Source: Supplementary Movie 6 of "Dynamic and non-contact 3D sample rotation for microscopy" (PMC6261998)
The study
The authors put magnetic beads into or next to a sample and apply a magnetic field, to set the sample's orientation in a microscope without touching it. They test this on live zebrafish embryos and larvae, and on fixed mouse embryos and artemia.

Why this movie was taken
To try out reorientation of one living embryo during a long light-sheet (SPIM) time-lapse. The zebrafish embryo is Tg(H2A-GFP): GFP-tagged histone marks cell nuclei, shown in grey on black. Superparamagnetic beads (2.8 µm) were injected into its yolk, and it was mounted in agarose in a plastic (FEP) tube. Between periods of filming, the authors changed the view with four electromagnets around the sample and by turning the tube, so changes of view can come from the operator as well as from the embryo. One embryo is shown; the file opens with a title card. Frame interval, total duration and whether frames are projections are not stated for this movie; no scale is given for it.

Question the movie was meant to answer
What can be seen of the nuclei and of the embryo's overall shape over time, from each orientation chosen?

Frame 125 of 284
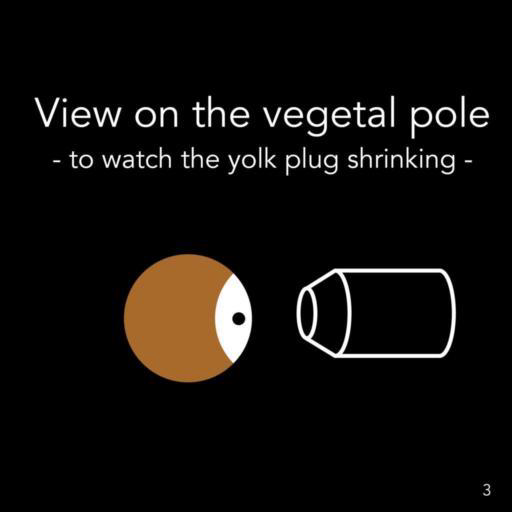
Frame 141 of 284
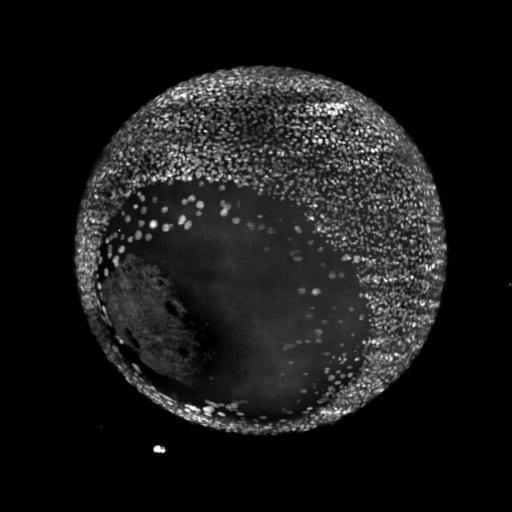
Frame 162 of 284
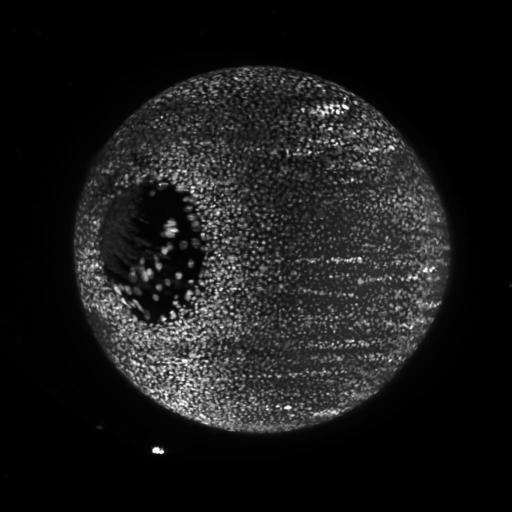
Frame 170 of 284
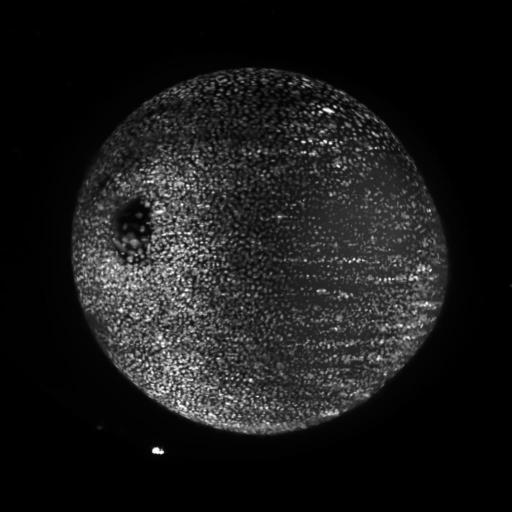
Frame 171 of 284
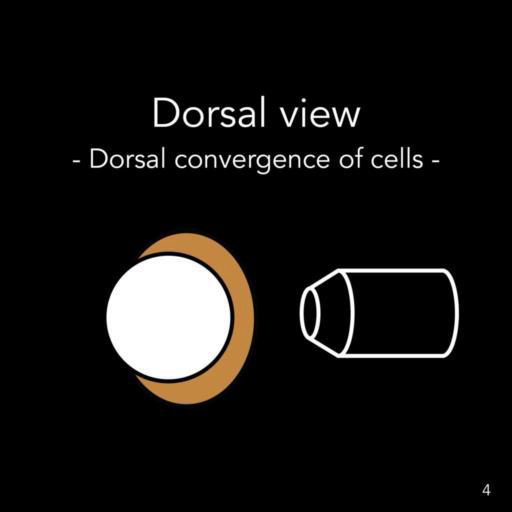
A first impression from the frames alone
Large nuclei gather into a clumped arc at the edge of the bare yolk. Seen: at 146 the bright large nuclei are fairly separate along the ring. At 154 many sit in touching groups along an arc well inside the plug, and at 162 tight clusters remain with empty yolk between them. Established: actomyosin and microtubules in the yolk cell act on this region in zebrafish generally. Inference: these may be yolk syncytial nuclei towed unevenly or piled up as the circumference shrinks. Bead injection could have disturbed the yolk cytoskeleton.

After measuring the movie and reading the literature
Yolk nuclei crowd ahead of the closing sheet
In one zebrafish embryo, the front row of large nuclei on the shrinking patch of bare yolk is crowded, and one tight knot of about 4 to 7 nuclei drifts along with it, but the row as a whole is no more clumped than chance and the knot was partly there before it became easy to see.

What cannot be tested comes first. This movie shows nuclei only, in one bead-injected embryo. It has no yolk dye, cell-membrane label, cytoskeleton, depth or bead-free control, so identity and cause are inference.

During zebrafish epiboly, embryonic sheets close over the yolk. The first reader saw separate large nuclei at frame 146 become a clumped arc at 154 and clusters at 162, and suggested yolk nuclei piling up or being towed.

The pixels support a smaller claim. A leading arc of large nuclei exists and is more crowded than the nuclei behind it in 3 of 4 measured frames; at 158 the difference fails. One knot is real and lasting: automatic template tracking found it in 20 of 20 steps, frames 144-164, and the sheet reaches it by 166-168.

General clumping is not supported. Against random placement in the same arc, nearest-neighbour distance was not shorter in any of 3 frames, and the largest linked group was not significantly large in any of 4. Only frame 150 gave p below 0.05, uncorrected.

Gathering over time is undecided. The knot goes from 2-4 detected nuclei at 146-149 to 6 at 150, while yolk haze clears: contrast rises from 0.29 at 146 to 0.86 at 154. Later frames degraded to early contrast mostly lose nuclei, but 150 and 152 still show 5-6. So haze explains part of the step, and nuclei joining or separating in depth may explain the rest. There is no lasting growth afterwards.

My explanation is ordinary: external yolk syncytial nuclei at the front of epiboly, crowded as the opening narrows, with one knot that may be chance. The nearest paper opened, PMC3798184, shows yolk nuclei beyond the EVL at 90% epiboly in control embryos; PMC2652113 describes dense external nuclei at 50%. PMC2783034 has yolk nuclei level with the margin in controls at an earlier stage. What is left as new is one knot followed live. Towing is untested, and so is injury: the injected controls are bright-field from 1 dpf and the other movies opened have no nuclear label.

The source paper prints the knot in the Fig. 4g vegetal still without comment, and the text read does not mention it. Bead-free embryos with a yolk-injected nuclear dye and depth would settle whether such knots are normal.

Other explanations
1. Optics as the whole account (haze clearing plus overlap in depth): about 15%. For: contrast triples from 146 to 154; detection was with a 4x/0.28 lens, so depth resolution is poor, and other panels of Fig. 4 are maximum projections. Against: the knot keeps its pattern over 20 steps and about 155 px; resolved frames 150 and 152, degraded to early contrast, still show 5-6 peaks. Seen: the contrast change. Untested: depth.
2. Nuclei really join the knot, at about 149-150, by cytoskeletal pull or tether: about 15% as an added cause. For: the step from 3 to 6 peaks is not fully explained by haze; e-YSN are linked to actin bundles and microtubules (PMC7058935; PMC12912265). Against: no lasting growth after 150; clumping not beyond chance. Untested: all mechanism.
3. Bead injection disturbed the yolk: about 10%. For: injection was vegetal or lateral, and a fibrous patch with holes lies beside the arc. Against: no tie between knot and patch or beads was found; injected larvae look normal in Supplementary Fig. 3, though its first time point, 1 dpf, is too late to test this. Untested.
4. The knot is EVL, forerunner or dying cells: about 8%. Against: lasting, smooth, large nuclei ahead of the spaced layer. No marker, untested.
Rivals 2 and 3 may add to the main explanation, so the figures do not sum to 100.

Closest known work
Nearest: PMC3798184 (opened at matching passages). Fixed, nuclear-stained zebrafish at 90% epiboly; YSL nuclei proceed beyond the EVL in controls, fewer after ethanol. Same: leading yolk nuclei late in epiboly. Differs: fixed; spacing and clumps not described in passages read. Left as new: one knot followed live in one bead-injected embryo.
PMC2652113 (opened at passages): external YSN more densely packed than internal at 50% epiboly; internal YSN of bbp mutants retract to a small region. Same: crowding of external YSN. Differs: earlier stage.
PMC7058935 (opened at passages): actin bundles reach e-YSN; YSN distribution uneven in fak1a morphants. Differs: knockdown.
PMC12912265 (opened at passages): e-YSN migrate vegetally with microtubules; cites Fei et al. 2019, which I did not open.
PMC2783034 (opened at passages): YSN move with the margin in control embryos and ahead of it in aplnra morphants at 6-8 hpf. This reads against YSN leading in normal embryos at that earlier stage.
PMC8904445 (opened at passages): yolk asters, no nuclear clumps in passages read. PMC12132318: defines e-YSL. PMC8585776: no match.
Ten title-and-abstract searches found no report of late e-YSN knots; this does not show that none exists.

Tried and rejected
Arc-wide clumping: rejected, not beyond random. 'Haze explains the whole gathering': narrowed after the degraded-contrast test left 5-6 peaks at 150 and 152. 'Clumps begin in the lateral view': narrowed, since merged bodies are also there at 100-104. Automatic plug segmentation: failed (holes, wrong component from 162), so no plug-area curve and hand-drawn bands instead. Small-nucleus detection mis-fired on the fibrous patch and sheet. Brightness over time: not used. Front nuclei were brighter at 150, 154 and 158 but not 162 (p=0.68), so brightness does not separate two nuclear classes in every frame.

